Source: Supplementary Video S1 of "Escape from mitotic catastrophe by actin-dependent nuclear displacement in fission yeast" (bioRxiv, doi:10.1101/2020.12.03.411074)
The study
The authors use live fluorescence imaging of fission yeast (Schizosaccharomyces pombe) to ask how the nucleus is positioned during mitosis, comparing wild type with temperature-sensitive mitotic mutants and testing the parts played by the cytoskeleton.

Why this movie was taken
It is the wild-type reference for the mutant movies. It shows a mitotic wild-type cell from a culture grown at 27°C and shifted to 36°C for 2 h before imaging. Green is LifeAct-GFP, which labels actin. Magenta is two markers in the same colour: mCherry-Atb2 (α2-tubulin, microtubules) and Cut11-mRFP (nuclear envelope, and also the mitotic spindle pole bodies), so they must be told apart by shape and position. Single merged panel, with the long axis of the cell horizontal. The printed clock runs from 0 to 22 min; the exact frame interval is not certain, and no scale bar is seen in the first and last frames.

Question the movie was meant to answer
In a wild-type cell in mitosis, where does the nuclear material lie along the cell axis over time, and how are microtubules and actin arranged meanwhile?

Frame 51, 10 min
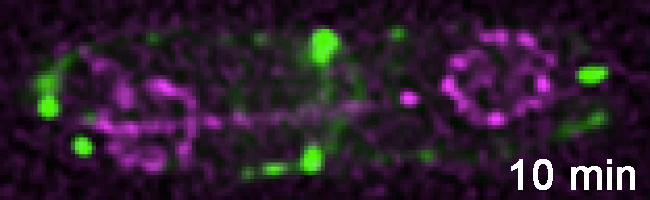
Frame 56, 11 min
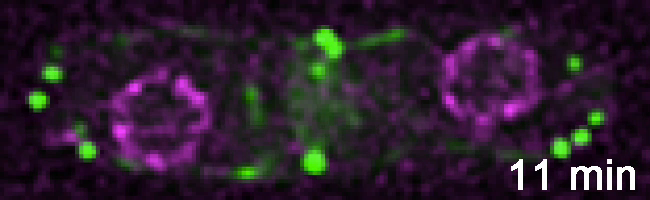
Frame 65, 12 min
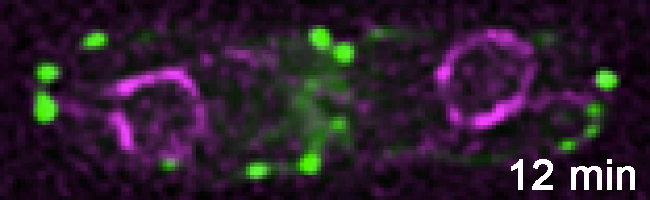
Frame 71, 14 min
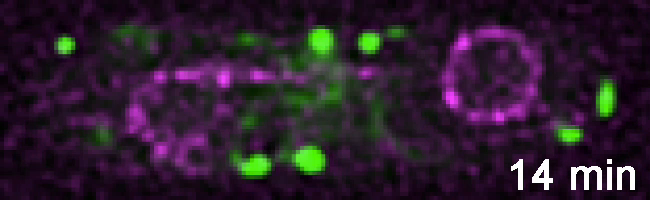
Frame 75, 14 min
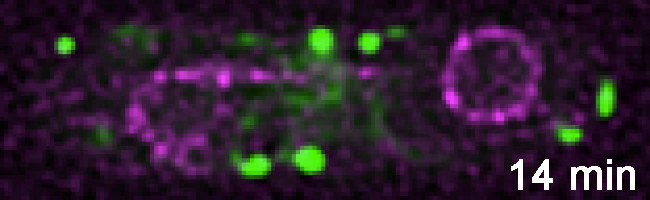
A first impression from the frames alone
A second, off-plane actin site keeps one axial position for about ten minutes. Seen: from 9 to 18 min almost every time point has a LifeAct spot, streak or cluster beside the ring at nearly the same distance from it, roughly a tenth of the cell length away. Sometimes other LifeAct structures share that axial level: a short transverse rod inside the cell at 11 min, a faint column of spots at 14 min, and a small spot on the opposite cortex at 16 min. The notes called the 14 min spot a nearby endocytic patch, but single patches usually last about 20 seconds. Inference: this is either a hot spot where patches assemble repeatedly or a weak second transverse actin structure, such as stray ring material or an old growth-zone or scar boundary. One-minute sampling cannot tell them apart.

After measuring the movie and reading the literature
Actin spots keep reappearing beside the division ring
In the one normal dividing yeast cell filmed, actin signal appeared in all ten one-minute snapshots at nearly the same place about 1.4 µm to one side of the division ring, most likely because short-lived membrane-uptake patches gather in the zone around the ring.

The decisive tests cannot be run on this material: there is no endocytic-patch marker, no faster sampling, and only one wild-type LifeAct cell.

Within those limits the observation holds. In 10 of 10 images from 9 to 18 min, the lower cortex about 1.4 µm to the left of the actin ring carries LifeAct signal. Single spots at 9, 12 and 14-16 min lie within 3 px of each other, while the mirrored cortex stays dark. An automatic detector scored 8 of 10. Uniform redraws never reached that in 150 trials, and redraws from the measured distances gave P=0.006, for one strip chosen after looking.

What sits there is not one object. It is a spot at 9 min, a bar joined to the ring at 10 min, round spots at 12 and 14-16 min, and larger clusters at 13 and 17 min. Fission yeast endocytic patches live about 20 s, so if these are patches they must be different ones. That they are patches is inferred.

The place and time are ordinary. Fimbrin-marked endocytosis forms a broad band around the ring as it matures, then occurs within about 2 µm of the division plane. Flanking patches appear in 4 of 4 other LifeAct movies, all mutant. A persistent position is clear in only 1 of those 4, mostly during septation. The myosin movie shows almost nothing off the ring, which weakly disfavours stray ring material.

Several measurements count against a special site. Minute-to-minute recurrence on this strip equals the shuffled value (0.20 and 0.19). S2 and the opposite cortex of this cell do not exceed redraw. The signal touches the ring at 10 min, which favours a cable or strand.

A second transverse structure is not supported. Interior signal at this level exceeds its control in 4 of 10 images, and by eye these are cables, a rod and spots. The averages do beat chance, so a weak band is not excluded.

The paper prints this cell in Figure 1C with the spots visible and unremarked. Figures 2-4 were not opened because their legends describe mutants.

The best reading is known division-zone endocytosis, unusually clustered in one cell. What remains open is whether one cortical spot is preferred within that zone. Imaging every 2-3 s with patch and ring markers and calcofluor, in many wild-type cells, would settle it.

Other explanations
1. Leftover ring strand or ring-linked cable end, about 14%. For: streaks on the left of the lower cortex at 4-5 and 8 min and a bar joining site and ring at 10 min. Against: separate round spots at 12 and 14-16 min; no off-ring peaks in the Rlc1 movie (mean 0.05 and 0.00 per image), though that is another cell and a mutant.

2. Circumferential structure at an old scar or growth-zone edge, about 4%. For: averaged interior and opposite-cortex signal above chance; the lower outline protrudes most at x=240-255 already before the site lights up. Against: 6 of 10 interior points at background, shapes are cables and spots, no bright actin before 9 min, outline estimate noisy (unusable in red). No scar stain exists.

3. Imaging artefact, about 2%. Against: one-channel, shape changes, absent before 9 min and from the mirrored cortex.

Within the best explanation, chance clustering against a preferred spot is unresolved: occupancy favours preference (P=0.006), minute-to-minute recurrence on this strip does not (0.20 against 0.19). Other strips are mixed: S10 upper 0.29 against 0.14 and S9 lower 0.36 against 0.24 favour local memory; S2 lower 0.14 against 0.12 and S10 lower 0.15 against 0.18 do not.

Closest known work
Nearest: PMC4833314 (opened). Fim1 patches form in a broad band around the ring during maturation, and within about 2 µm of the division plane during constriction, mostly near the furrow rim. Same: place, time and likely structure. Differs: pooled positions and a 2-min movie; no claim, in the passages read, of one spot reused for ten minutes. Left as new: only the ten-minute constancy of one position in one cell.

PMC6977972 (opened): capping protein patch lifetime 18.4 ± 3.5 s, overall about 20 s; nothing on site reuse in the passages read.

PMC7814194 (opened): published version of the source; no comment on the site in the passages found.

Searches on hot spots, birth scars and persistent clusters gave no closer result (titles and openings only, so absence is weak evidence).

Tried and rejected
Second transverse ring: averages above chance, but 4 of 10 interior points and cable-like shapes. Cell-outline shoulder: small in green, unusable in red, not relied on. S3 position at -91 px: changing separate patches during septation. Minute-to-minute memory on this strip: not above shuffled. First script failed on a missing module.

